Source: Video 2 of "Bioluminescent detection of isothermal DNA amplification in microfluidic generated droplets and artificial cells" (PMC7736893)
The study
The authors put a heat-triggered isothermal DNA amplification reaction (LAMP) together with a bioluminescent reporter (BART) into small water-in-oil droplets and image the light the droplets give off. In BART, pyrophosphate released by DNA synthesis is converted to ATP, which luciferase uses to make light. There are no cells.

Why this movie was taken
It is the sample with DNA template, to be compared with a no-template control. Aqueous droplets (target diameter 500 µm) carry artificial NOS terminator template, 1 × 10^8 copies each, with matching primers, and sit in mineral oil in a cut length of clear tubing (0.5 mm inner diameter) at 60 °C. One view: a fixed greyscale photograph taken beforehand under illumination, with detected photons overlaid in colour (blue in the frames seen). The grey picture is not live. One frame per 10 s; no clock or scale bar seen. The supplement lists 180 frames over 1800 s for this video and 60 over 600 s for the control, but this file has 60, so the total duration is unsure.

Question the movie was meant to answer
How does light output from each template-containing droplet behave over time during heating, and how similar are the droplets to each other?

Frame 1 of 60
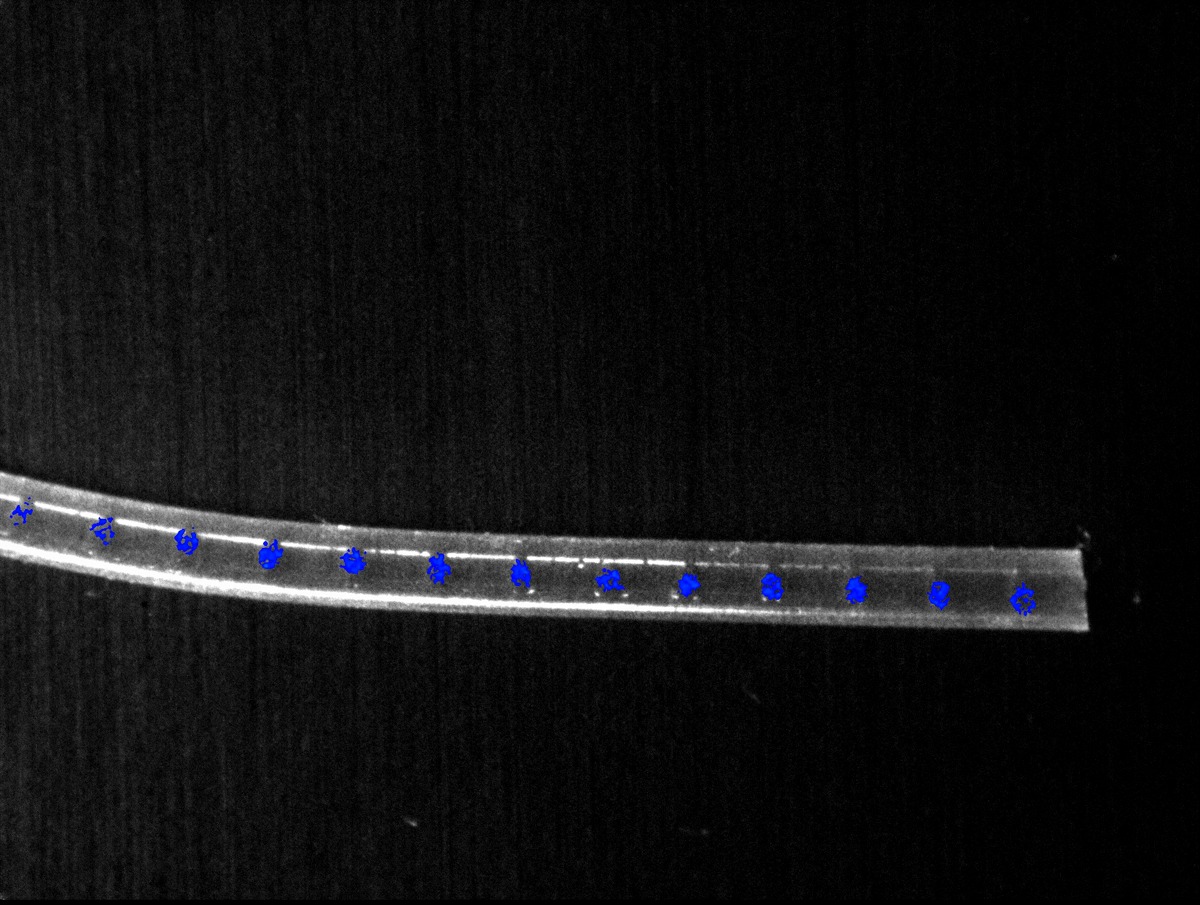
Each aqueous droplet is a sealed, cell-free reactor, kept apart from its neighbours by mineral oil. At 60 °C, a strand-displacing polymerase should extend LAMP primers on the NOS terminator template, and the looped products prime further synthesis, so copying accelerates. Each nucleotide added releases pyrophosphate; in standard BART chemistry, ATP sulfurylase joins it to adenosine phosphosulfate to make ATP, which luciferase spends oxidising luciferin. Light therefore follows pyrophosphate release while adenosine phosphosulfate lasts, rather than accumulated DNA. In bulk BART, a background glow is followed by a sharp peak that drops below the starting level (PMC2994769). This experiment asks whether droplets loaded with about 10^8 copies each follow such a course, and whether they do so together.

Luciferase is already working in all 13 visible droplets: each gives a small, patchy cluster of detected photons, with dark oil between them. The broken patches suggest weak output near the detection threshold, and their differences may be mostly photon statistics. This early glow is not proof of amplification, because the paper's template-free droplets also glow from their first frame. In bulk BART the background comes mainly from luciferase using dATP, with a possible small contribution from trace ATP and pyrophosphate (PMC2994769); early synthesis could add to it here. The regular spacing of the signals along the tubing indicates that the droplets have stayed separate, giving 13 parallel reactions to compare.

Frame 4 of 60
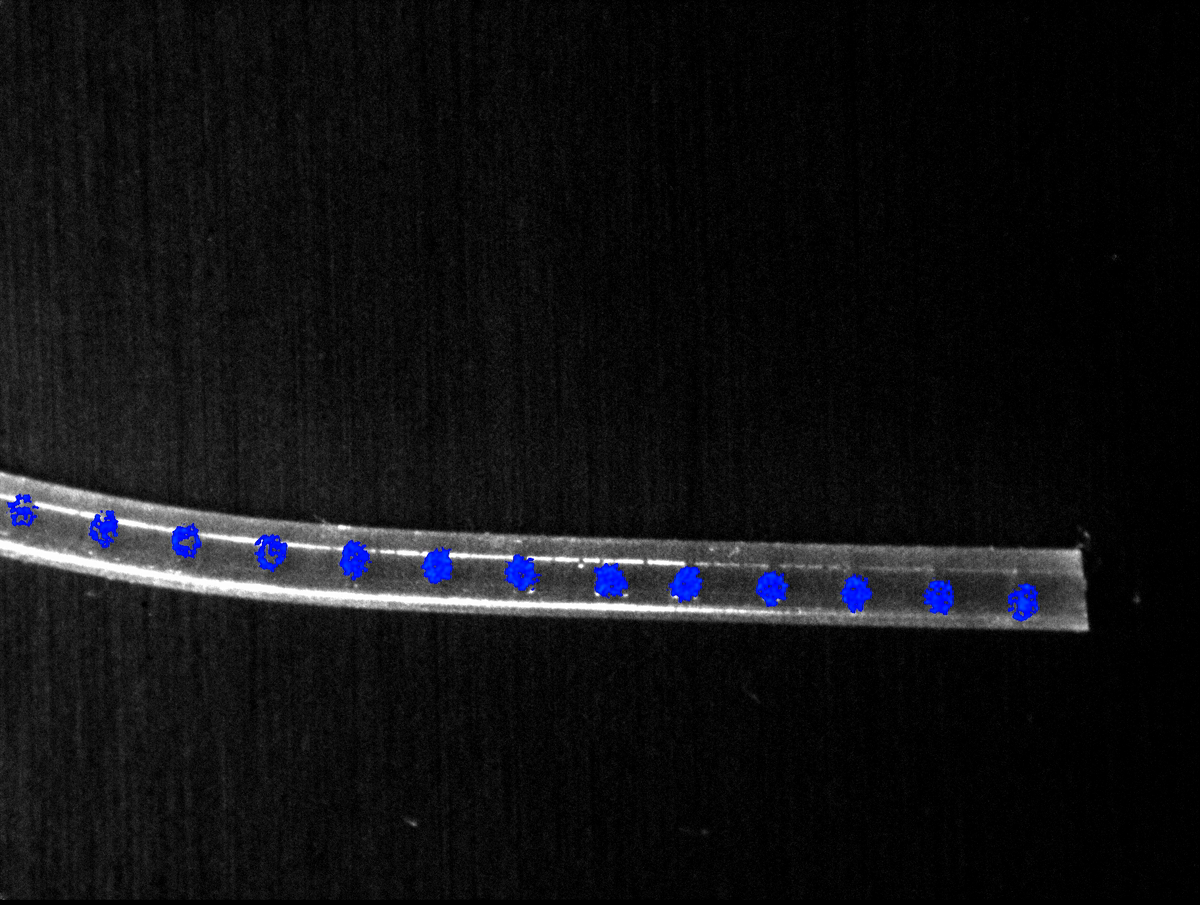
Luciferase in all 13 droplets is now giving off more light: within about 30 s, the broken patches fill in and widen into more continuous clusters, and the summed signal about doubles. More than half of the gain comes in the first 10 s, after which output keeps rising by a little over a tenth per step. Such a quick, shared step that then slows does not look like self-priming LAMP, which should accelerate and in bulk reactions usually takes minutes. Warming towards 60 °C could speed luciferase and ATP sulfurylase on substrates already present, but the paper's template-free droplets show no such step and dim slightly over their first 30 s. Unless those were already hot when recording began, early pyrophosphate from extension on the abundant template is at least as likely a source.

The droplets brighten together, but not equally. Those farthest from the cut end stay patchier throughout, so their difference is probably not just photon statistics, as I suggested earlier. Template-free droplets near the same edge of the view are dimmer too, so poorer light collection or uneven heating there is the likely reason. The signals stay separate, with no sign of droplets merging.

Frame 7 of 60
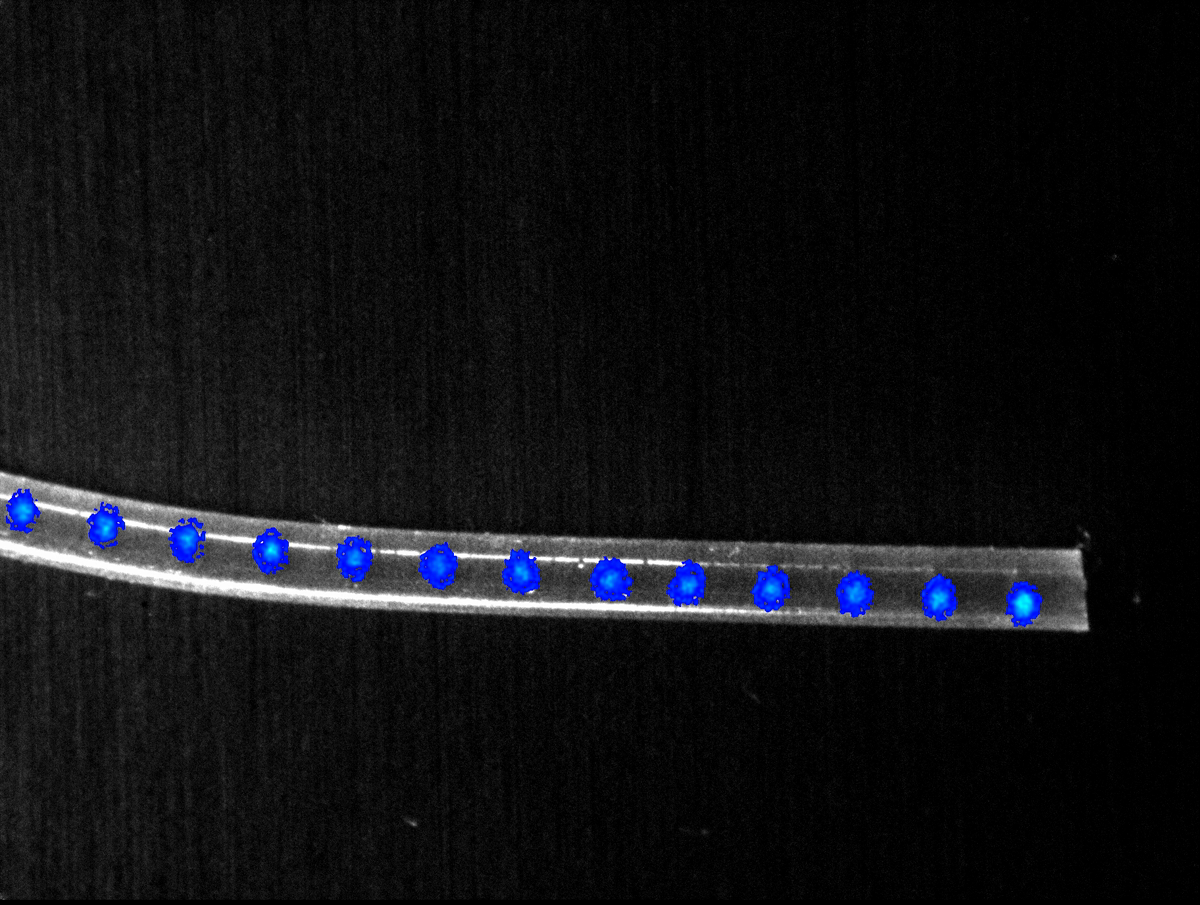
Light output is now accelerating in all 13 droplets, which fits DNA synthesis beginning to feed the luciferase. The earlier slowing was brief: the row's summed signal rises by about a sixth in the first step and by more than a quarter in each of the next two, almost doubling in 30 s. Brighter centres appear first in the droplets towards the two ends of the row, and by the current frame every droplet has one. An accelerating rise is hard to explain by simple warming and is what self-priming LAMP should produce as pyrophosphate release, and so ATP supply, grows. The paper's template-free droplets stay nearly level over the same stretch, which supports amplification, and abundant template would favour so early a start.

The droplet at the cut end now leads clearly, while the middle droplets have the dimmest centres. The droplets farthest from the cut end, the patchiest before, also have centres at least as bright as the middle ones, so poor light collection cannot explain this order. Local temperature may shift the onset slightly. The bright centres probably reflect droplet depth and optical blur, not a localised reaction.

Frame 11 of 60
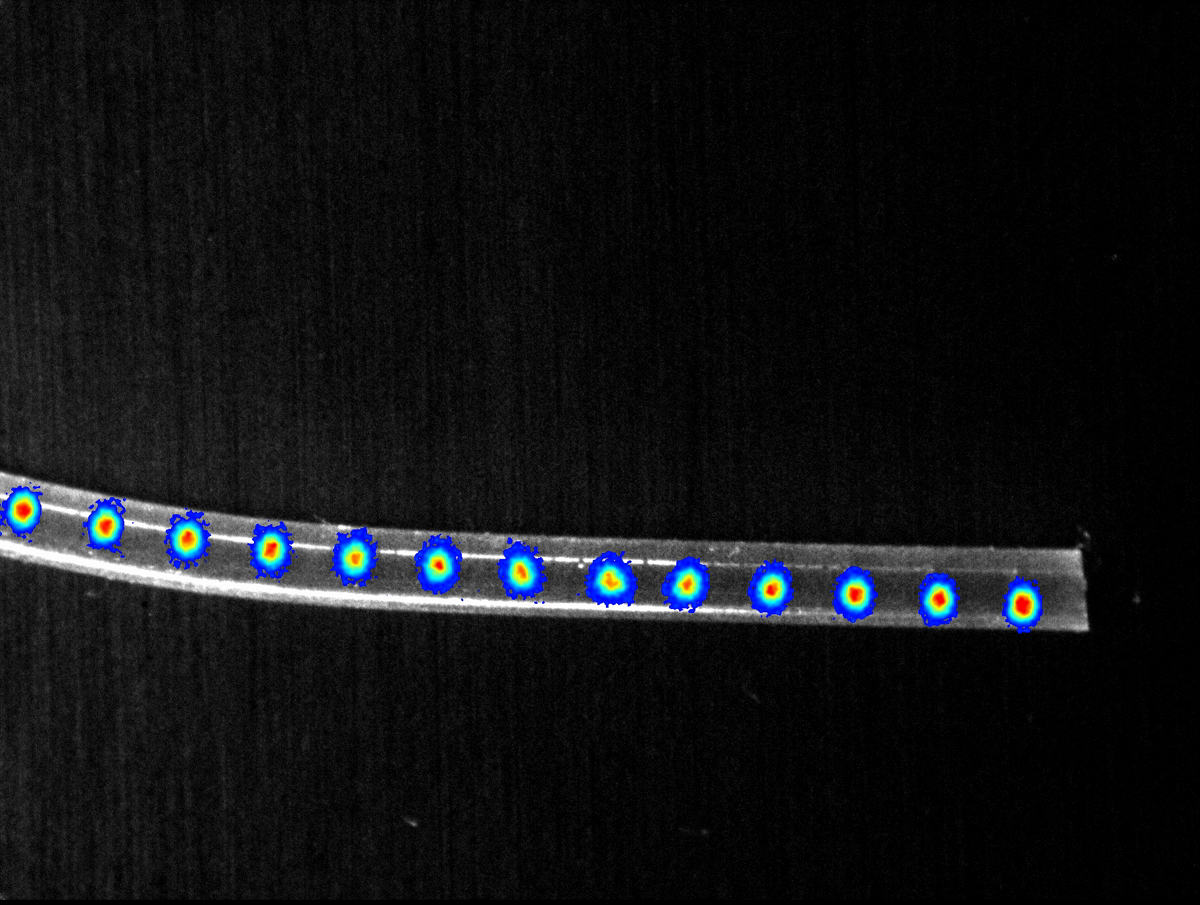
DNA synthesis is now probably well into its self-priming phase: light output climbs in every one of the 13 droplets at each step, with no pause or fall, and the row's summed signal more than triples in 40 s. More looped products give the polymerase more priming sites, so pyrophosphate, and then ATP, reaches luciferase faster. The paper's template-free droplets show no such burst over 1800 s, so the rise depends on template rather than on warming. The emitting areas also widen, most likely because brighter light lifts their dim, scattered edges above the detection threshold, rather than because droplets swell.

The droplets run nearly in step. The one at the cut end still leads, those at the far end come next, and the middle ones follow it by about one frame or less, roughly 10 s. With about 10^8 copies each, chance differences in template loading should be negligible, so this lag probably reflects temperature, volume or reagent differences. No droplet has visibly peaked, although the brightest centres have just reached the top of the display scale, where further gains are hidden.

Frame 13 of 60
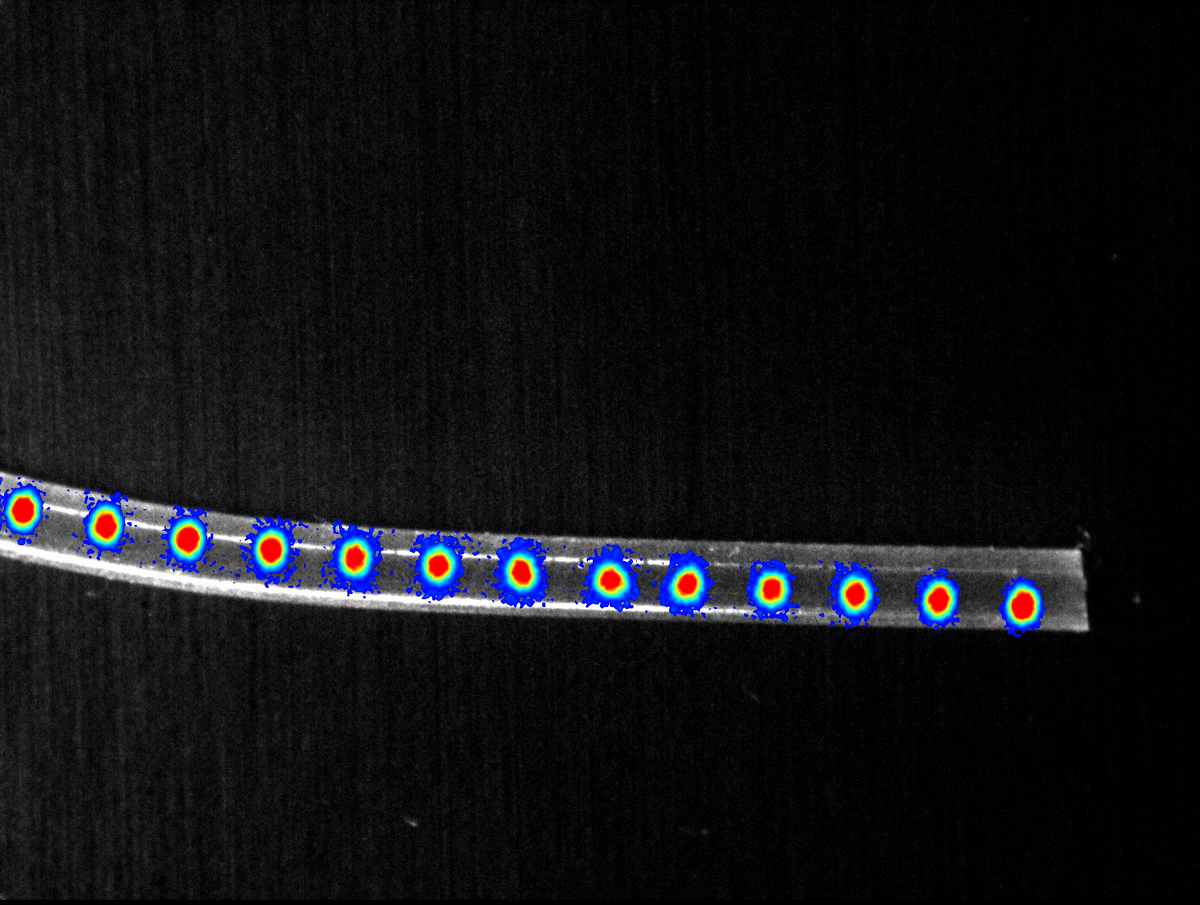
DNA synthesis is still adding to the ATP supply in all 13 droplets, and luciferase is turning it into more light. Every droplet's centre now reaches the top of the display scale, so peak values can no longer be compared. The saturated cores widen at both steps, though, so total output is still rising and no droplet has turned over; whether the rise is still accelerating cannot be told.

The lead has narrowed: droplets farthest from the cut end have nearly caught up with the cut-end droplet, while several in the middle and its immediate neighbours keep smaller cores. Their order is therefore not fixed by onset alone; slight temperature or volume differences may also affect the rate.

Sparse signal now appears in the oil and tubing wall around droplets away from the cut end. This is probably scattered or guided light from brighter droplets, overlapping between neighbours. ATP and luciferase are poorly soluble in mineral oil, and the distinct cores argue against merging.

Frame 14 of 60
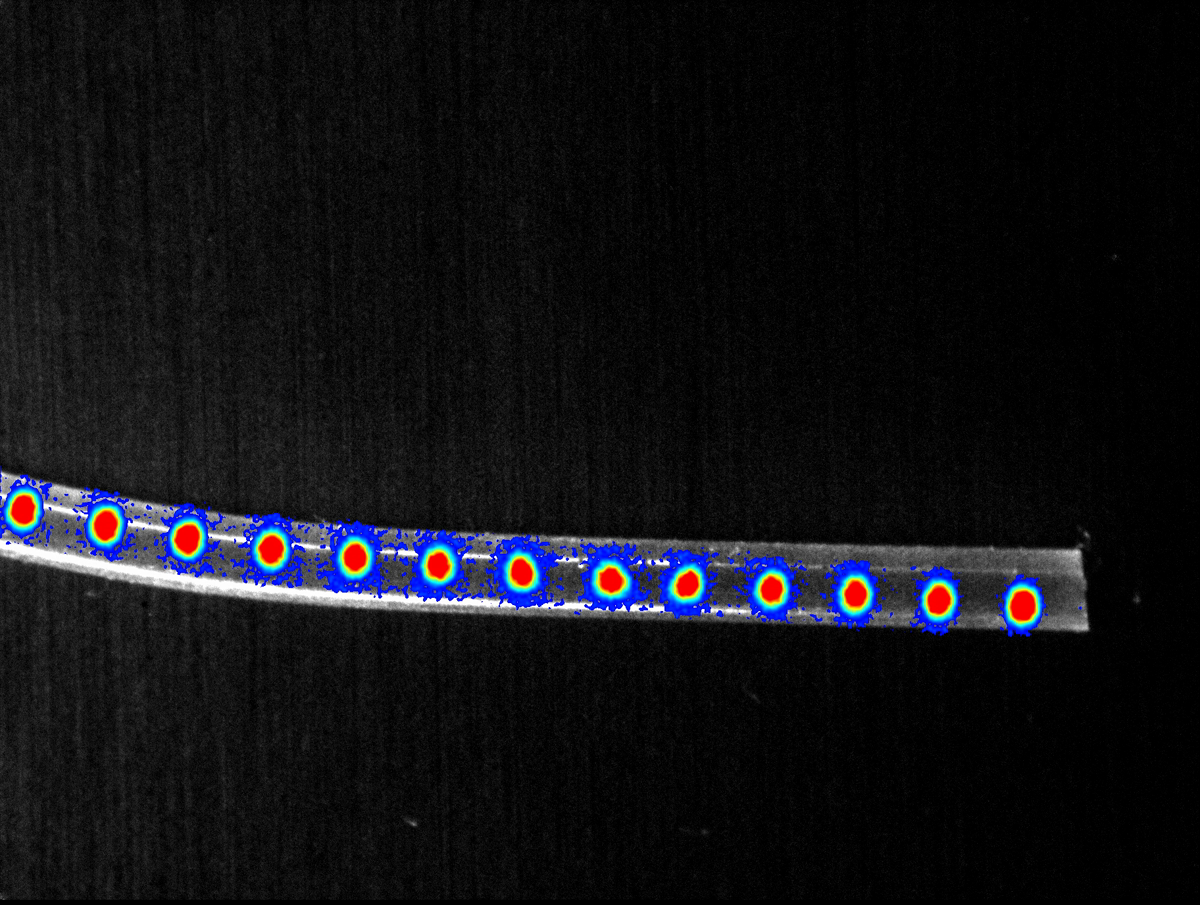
The polymerase is still releasing pyrophosphate fast enough to raise ATP supply in all 13 droplets: every saturated core widens again in this single step, and none dims. This suggests that neither falling synthesis nor pyrophosphate build-up, which can inhibit luciferase, yet outweighs the gain. With the centres saturated, core width shows that output is rising but not whether the rise is accelerating.

The middle droplets, which had the smallest cores, now look closer to the others. This fits reactions on similar courses with slightly different timing, although saturation also compresses real differences.

Signal in the oil and wall thickens between droplets along most of the row but stays sparse by the cut end, despite the bright droplet there. That fits overlapping scattered light from neighbours on both sides better than leaking reagents, and the cores remain separate.

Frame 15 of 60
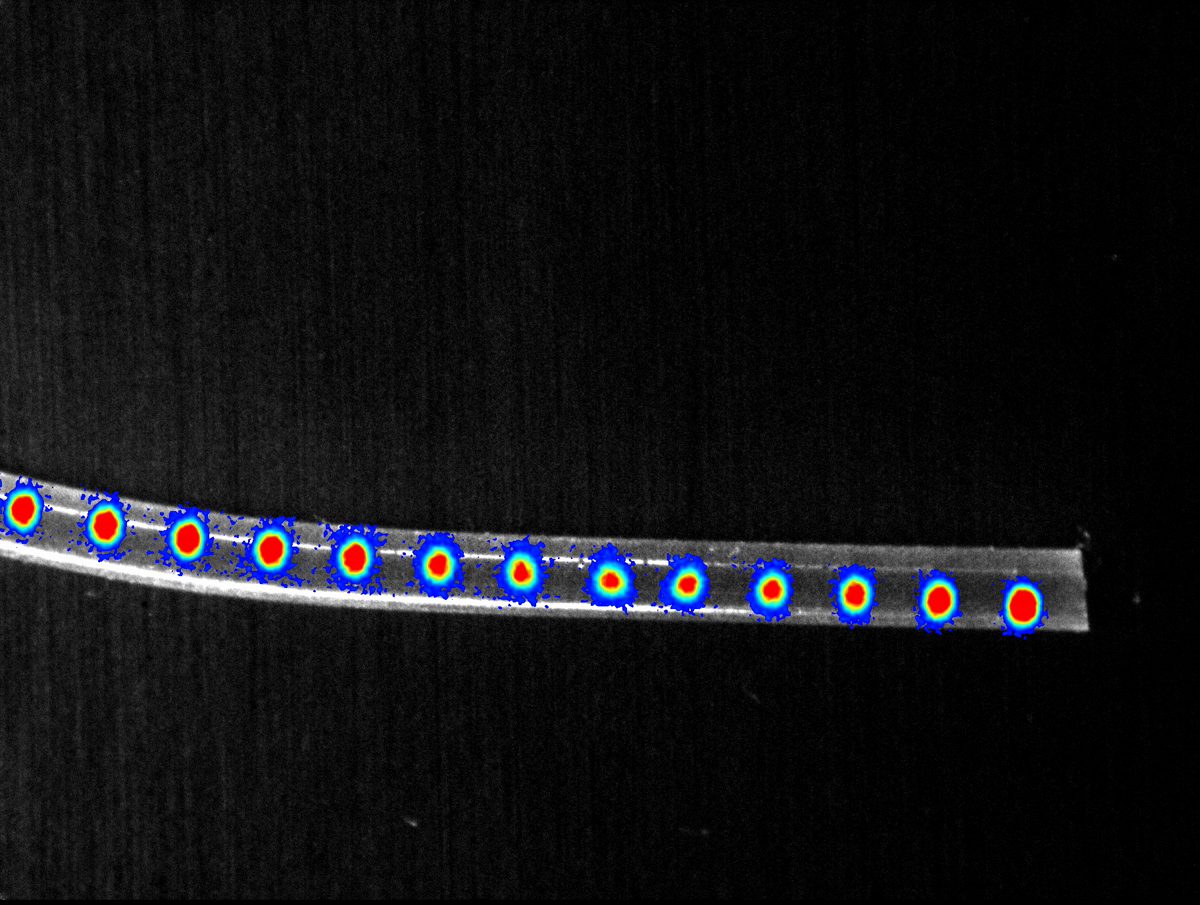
The reactions in the middle droplets have passed their light peak: their saturated cores lose roughly a third to two-thirds of their area in one step, while the cut-end droplet's core grows slightly and those at the far end lose only about a tenth or less. A uniform change in display scale would shrink every core, so the graded fall is probably real. It is the first sign of the rise-and-fall course typical of bulk BART. There, the switch-off is attributed to adenosine phosphosulfate running out: pyrophosphate from continuing synthesis can no longer become ATP, builds up and inhibits luciferase (PMC2994769). The same probably happens here, so falling light need not mean that copying has slowed; this movie's light alone cannot tell.

The middle droplets brightened slightly later yet fall first, so my earlier picture of similar courses differing mainly in timing looks too simple. They may have peaked lower or turned over sooner, perhaps through slight temperature or reagent differences, but saturation hides their true peaks.

Signal in the oil also thins, as scattered light should when droplet output drops; leaked reagents would be less likely to vanish so quickly.

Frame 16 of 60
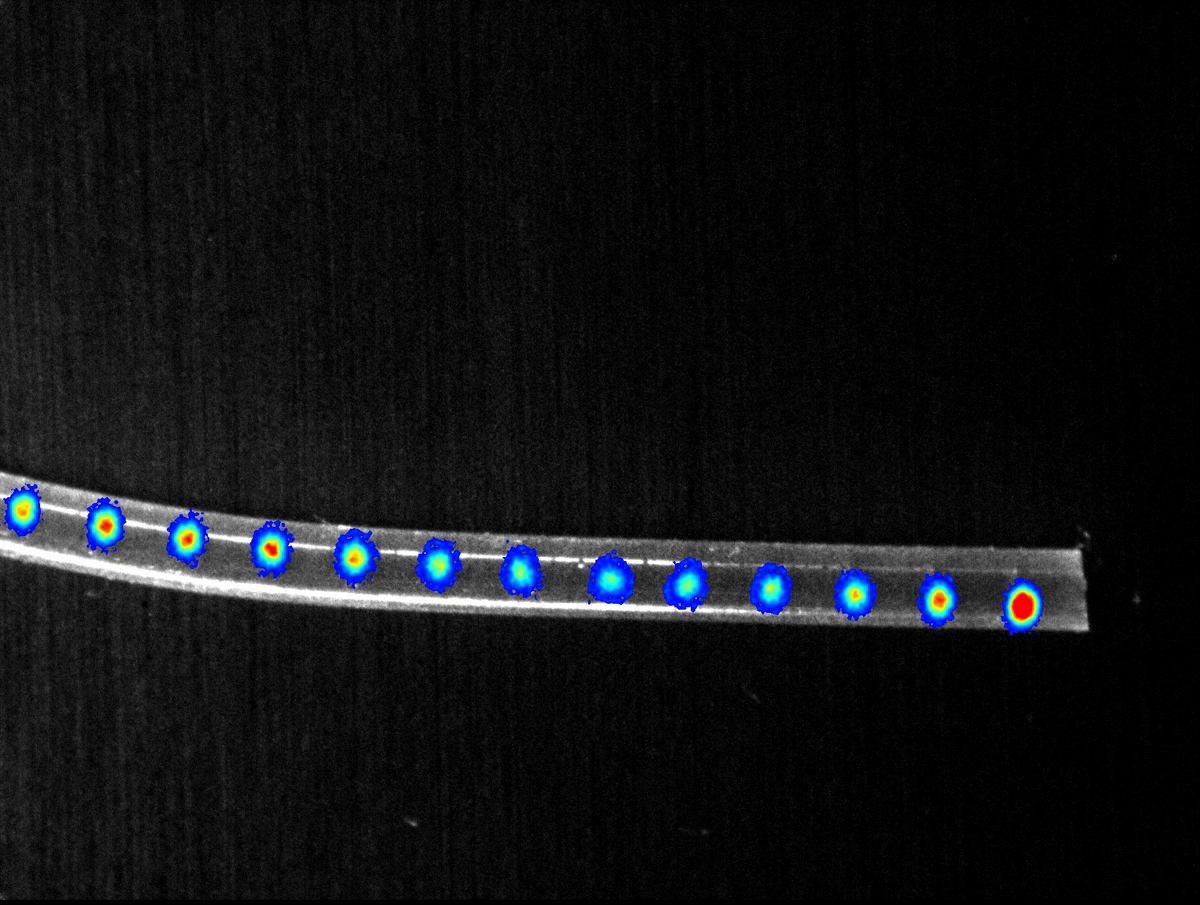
Light output is now falling in all 13 droplets, so the whole row has passed its peak. The middle droplets, first to turn, have lost their saturated centres entirely. Those at the far end, which nearly held one step ago, drop to small or no saturated cores, while the cut-end droplet dims least and still saturates. Because the cut-end core grew one step ago while the middle ones shrank, a change of display scale cannot explain the staggered fall.

The decline is steeper than the rise: one or two steps undo gains that took several. Amplification slowing alone would probably not cut light this fast, since luciferase should still have ATP to spend. Pyrophosphate building up once adenosine phosphosulfate is spent, and inhibiting luciferase, is the more likely cause; gradual heat inactivation fits less well, because the paper's template-free droplets keep their glow for 1800 s. The staggered order supports earlier turnover in the middle, although lower peaks remain possible. Signal in the oil has almost vanished, further supporting scatter over leakage.

